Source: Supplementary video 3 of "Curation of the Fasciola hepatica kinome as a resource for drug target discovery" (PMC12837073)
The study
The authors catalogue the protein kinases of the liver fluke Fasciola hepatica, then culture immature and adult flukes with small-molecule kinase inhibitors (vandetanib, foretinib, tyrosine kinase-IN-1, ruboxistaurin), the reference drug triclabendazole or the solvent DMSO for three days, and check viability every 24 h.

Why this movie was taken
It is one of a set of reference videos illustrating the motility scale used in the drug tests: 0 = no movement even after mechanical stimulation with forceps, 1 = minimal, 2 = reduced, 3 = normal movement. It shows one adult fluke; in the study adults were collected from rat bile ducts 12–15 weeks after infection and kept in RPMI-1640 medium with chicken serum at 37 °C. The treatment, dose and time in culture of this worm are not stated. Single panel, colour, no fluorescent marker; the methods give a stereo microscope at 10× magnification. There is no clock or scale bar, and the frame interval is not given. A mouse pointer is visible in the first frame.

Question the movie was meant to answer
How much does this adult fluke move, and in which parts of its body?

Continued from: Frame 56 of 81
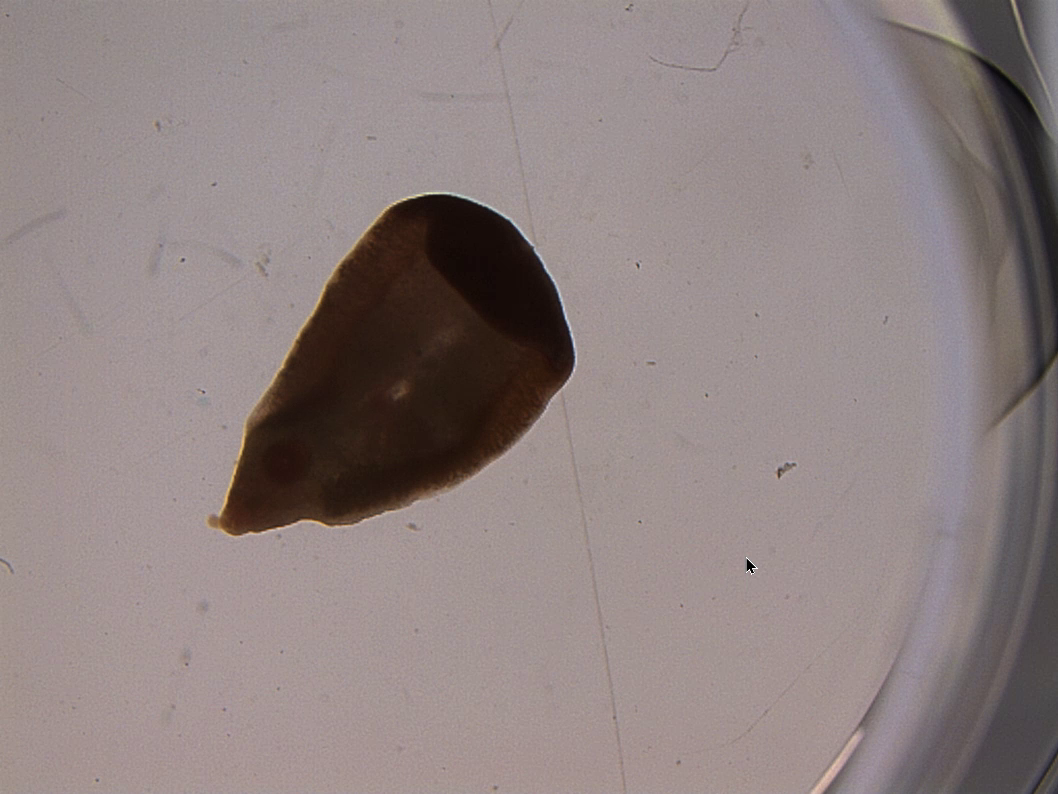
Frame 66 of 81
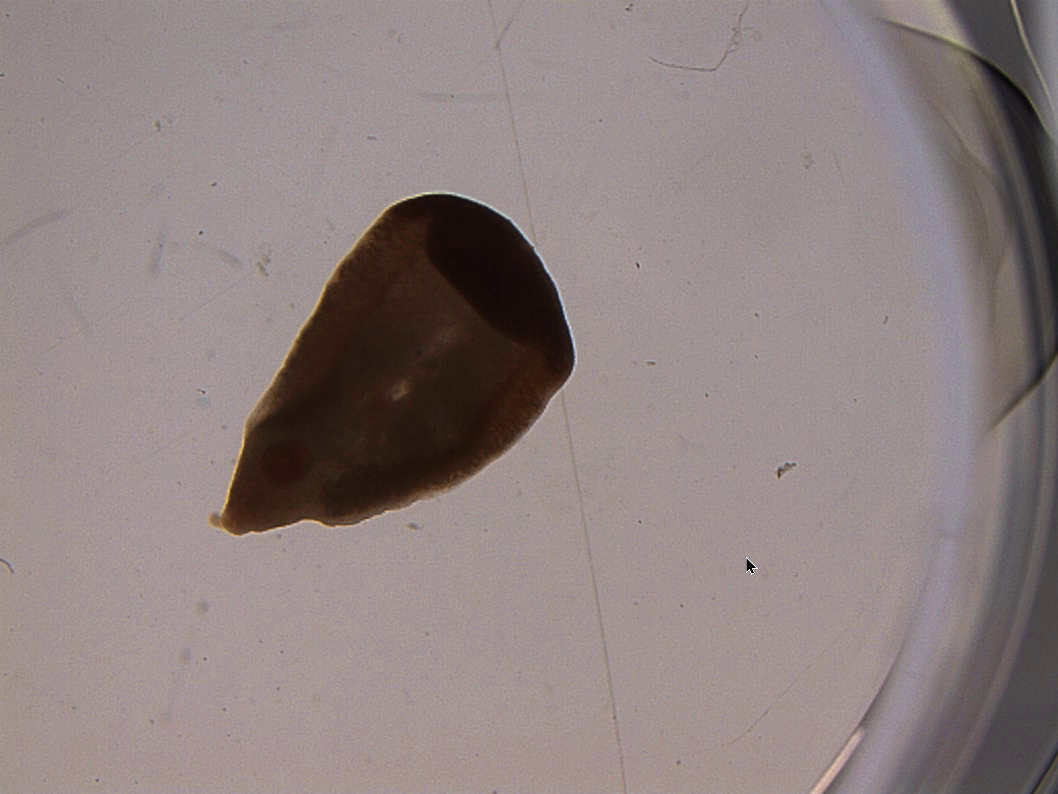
The fluke stays nearly at rest through this longer stretch, and no part of the body wall visibly contracts. The ventral sucker and shoulder notch hold their places. The head tip and bead sit a hair further from the notched side, too small a difference to count as a new bend, and the rear fold's edge creeps rearward by a similarly tiny amount.

The forebody has swung out and back earlier but now pauses, so its activity comes in isolated bouts with long gaps. A fluke whose muscle is weak, or whose nerve cords fire rarely, would behave this way; the movie cannot tell these apart. The bead neither grows clearly nor detaches, so whatever pushed it out, whether pharynx, forebody muscle or passive leakage, shows no clear second episode.

A small particle beside the body keeps drifting while the worm stays put, so the stillness belongs to the fluke and not to a stalled recording.

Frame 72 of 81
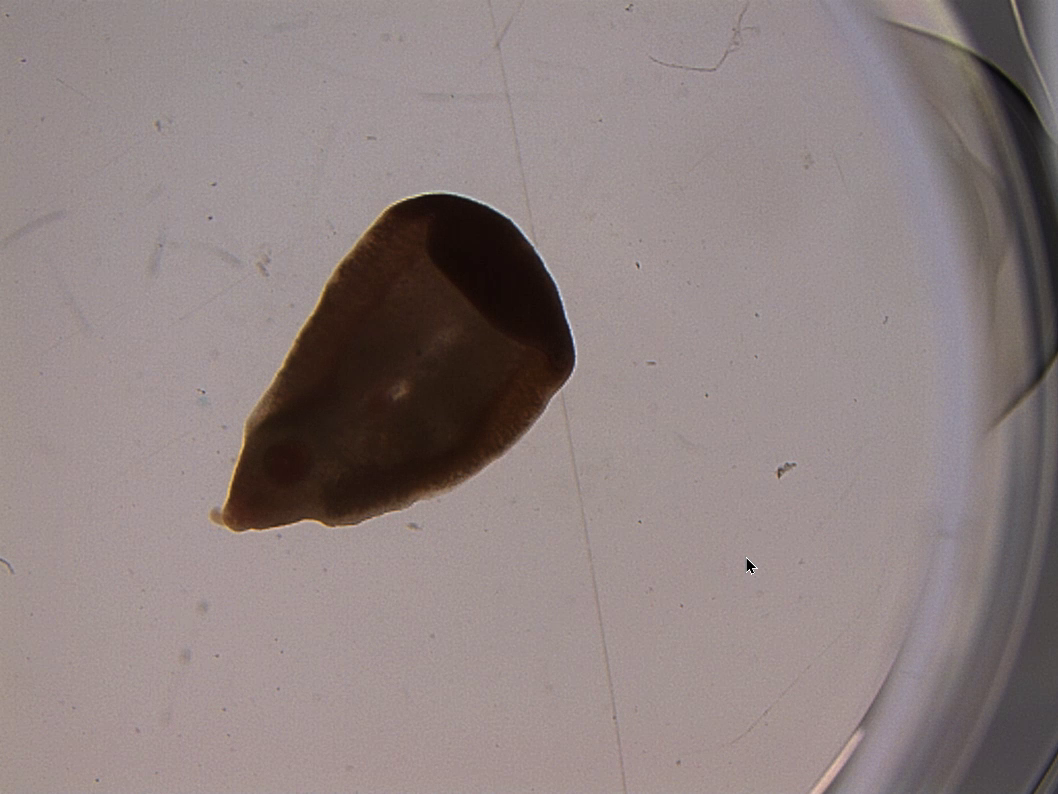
The fluke bends and draws in its head tip again, and its rear fold moves at the same time. The underside of the tip shifts by about two thirds of a percent of the visible body length away from the notched side, carrying the bead with it, and the opposite head margin starts to bulge. The ventral sucker hardly moves, so the bend lies mainly in front of it. Longitudinal muscle on the side away from the notch, probably contracting weakly, would both shorten and bend the cone.

At the rear, the inner edge of the dark fold slides toward the rear while the outer margin moves out by about half as much. This is what doubled tissue does when it rolls open, so it supports the reading of a fold that is starting to loosen. It could be weak muscle action, fluid pressed backward from the contracting head end, or passive elastic unrolling; the movie does not separate these.

The bead looks larger than before and stretched along the margin. It may be receiving more material or turning to show a broader face. Movement now reaches both ends of the body, though it remains slow and very small.

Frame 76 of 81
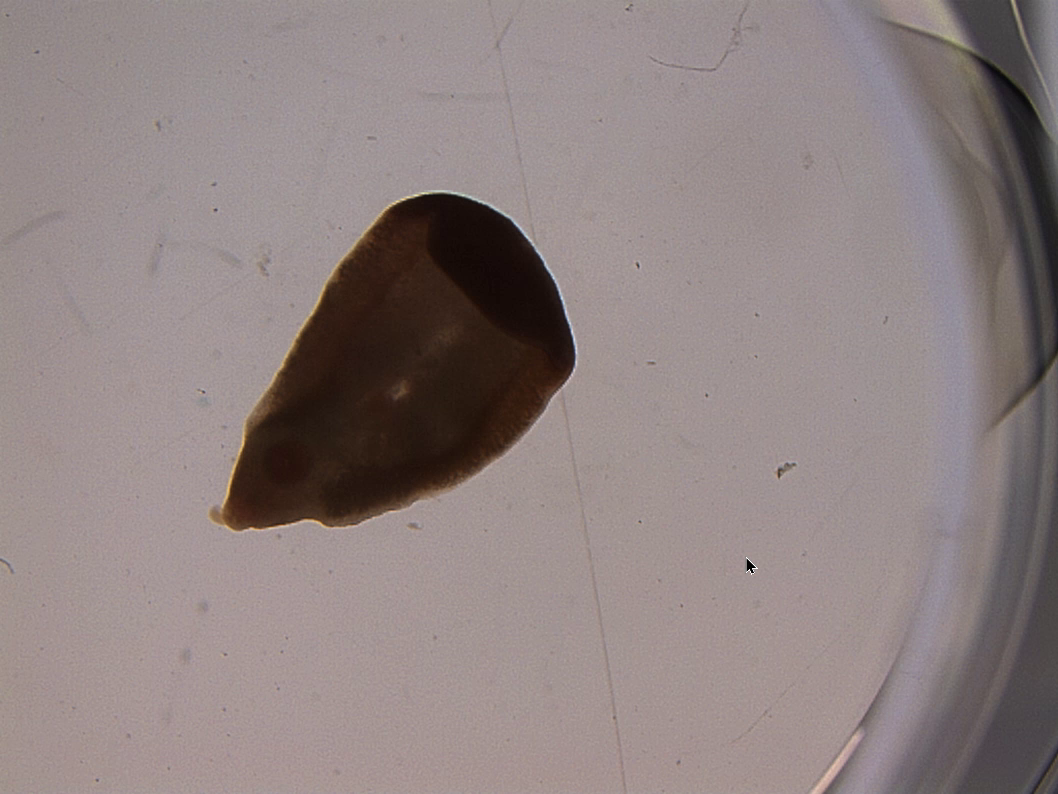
The fluke is still moving slowly at both ends. The head tip continues to bend away from the notched side, less than in the last interval, with the opposite head margin bulging outward and the neck drawing in beside the notch. The continued change of shape in several parts of the cone fits sustained, weak longitudinal tone on one side.

The rear fold keeps opening: its inner edge slides further rearward and the outer margin moves out by roughly half that amount, so the doubled strip becomes slightly narrower. No contraction wave links the two ends, and the ventral sucker between them stays nearly still. Simultaneous bending in front and unrolling behind could mean that muscle squeezes tissue fluid backward, but passive loosening of the fold would look the same.

The bead remains attached and shows a slightly larger outline, either because more material enters it or because the turning tip exposes more of it. The movement remains far smaller than that of a vigorous fluke, but it is not rest.

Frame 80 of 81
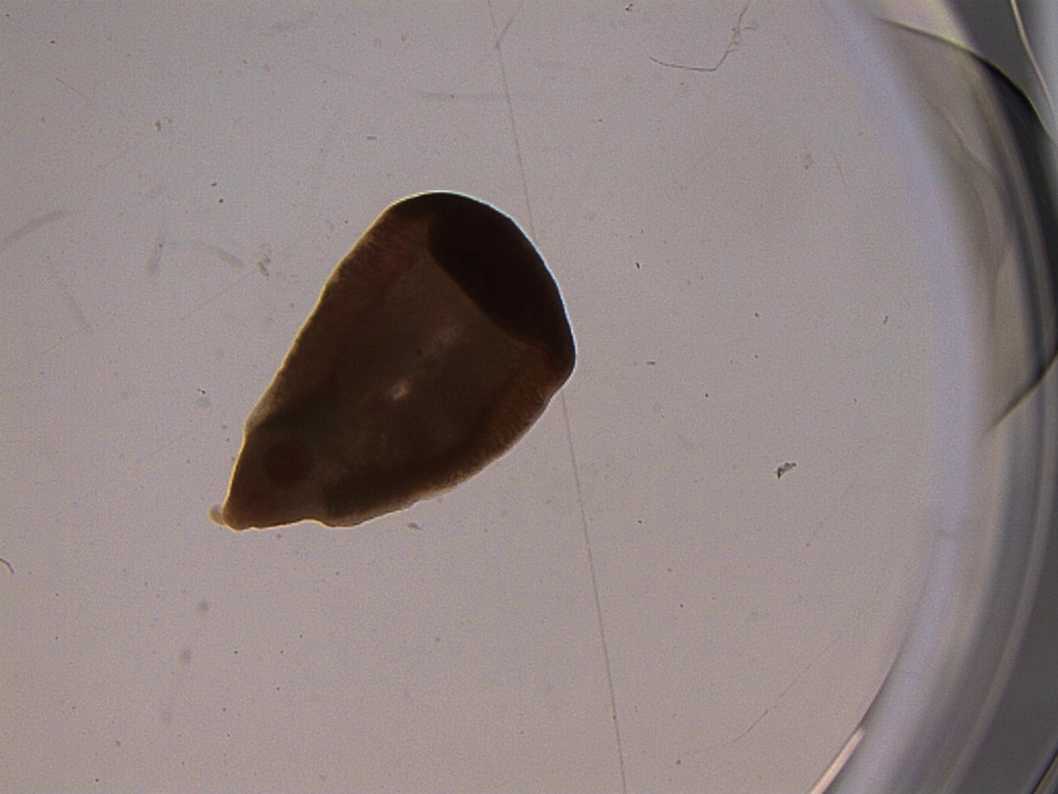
The fluke's forebody is settling into its new posture while the rear fold goes on loosening. The head tip bends only a trace further, and the head margins no longer shift clearly. The fold's inner edge still slides rearward and the rear margin still moves out, so the hind end slowly lengthens. The bead stays attached and about as large as before.

Over the movie, the forebody has bent out slowly and swung back more quickly, made a second weaker swing, and later bent again, with a bead emerging at the head tip. Reversing movements of this kind fit weak, sporadic muscle activity better than settling. The hind end never carried a contraction wave; its fold has opened only in the later part, and muscle, fluid pressure and passive unrolling could each explain that.

This is far from normal motility and best fits minimal movement, most clearly reversing at the head end. A score of 0 requires no movement even after touch with forceps (PMC7779637), and the spontaneous swings argue against it. The cause of the weakness, drug or otherwise, remains unknown.

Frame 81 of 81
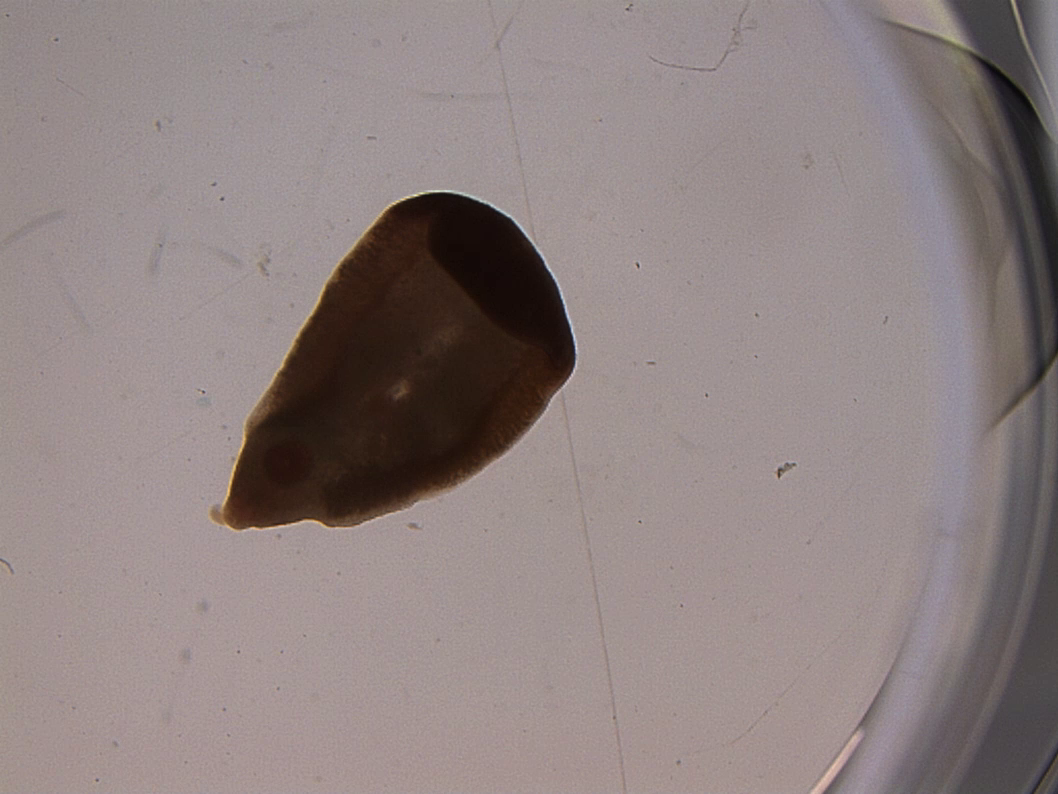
The fluke does not visibly change in this last, single-frame step: the head tip with its attached bead, the ventral sucker, the shoulder notch, the margins and the rear fold all keep their positions. So short an interval could catch only a fast twitch of the body-wall muscle, and none occurs; it says nothing about the slow changes at the two ends of the body.

The overall reading therefore stands. This adult, not touched with forceps, shows minimal movement: small, reversing swings of the head end and a slow, slight opening of the rear fold, with no contraction wave along the body. How strongly its nerve cords and muscle can still respond would have to be tested with forceps.

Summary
The adult fluke moves by setting muscle layers in its body wall against fluid-filled tissue. In flukes generally, circular fibres lengthen the body, longitudinal fibres shorten it, and paired ganglia and nerve cords coordinate them. Here that system is almost silent, but not quite. No contraction wave crosses the body from frame 1 to 81, and the largest displacements are only about 1 to 2 percent of the visible body length.

The head end moves in bouts. The cone bends slowly away from the notched shoulder until about frame 22, swings most of the way back by frame 28, and makes a smaller out-and-back swing around frame 31. A pale bead emerges from the tip between about frames 22 and 34 and stays attached. After a further slight bend (36 to 46) and a long pause, the tip bends and draws in again from about frame 66. The rear also changes late: from about frame 53, and mostly after 66, the inner edge of the dark fold slides rearward and the rear margin moves out about half as far, so the fold opens slightly. Real durations are unknown.

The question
The fluke moves very little. The forebody shows small, reversing swings (frames 1 to 28 and about 28 to 36) and a later bend (66 to 81); the ventral sucker follows the early swings by less than half a percent of body length. The hind end shows only slow opening of its fold. The adult shown as dead (score 0) in the same set drifts less and more steadily: nine tenths of its outline moves by under 0.7 pixel in the whole movie, against about 3 pixels for the first head swing here and 7 for the fold edge. The normal adult (score 3) reshapes its whole body, and the score 2 adult moves more of its outline. Score 1, minimal and sporadic movement (PMC7779637), therefore fits best. It is also the one adult score not illustrated by the set's other three adult videos, and the set's immature score 1 video is described as sporadic movement at the anterior end. No forceps stimulation is seen, and the missing frame interval prevents any statement about speed.

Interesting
First, the bead emerges just as the first forebody bend is released. Shared muscle activity could explain both, but the timing alone does not prove it. The bead neither disperses nor detaches and looks larger late in the movie, by growth or by turning. It could be regurgitated gut material, which flukes release periodically (PMC9143473), mucus, everted tissue or a tegumental bleb. Higher magnification, a membrane dye and electron microscopy of the tip would distinguish these.

Second, the forebody swings out slowly and back more quickly, then pauses. This fits weak muscle near the suckers and cerebral ganglia outlasting body-wide movement, or a worm that is resting. I am confident of the displacement and moderately confident that muscle causes it. Longer timed recordings, forceps touch, and serotonin, which is thought to have a core role in fluke neuromuscular control (PMC9639813), would test this against killed worms.

Third, the fold's edge travels about twice as far as the rear margin, as expected if doubled tissue rolls open. This supports the dense region being a fold. Its opening overlaps with the late head bend, so fluid pressed backward is one possible cause; active muscle and passive unrolling are others. Watching whether such a fold opens in killed worms, and whether it refolds in live ones, would help.

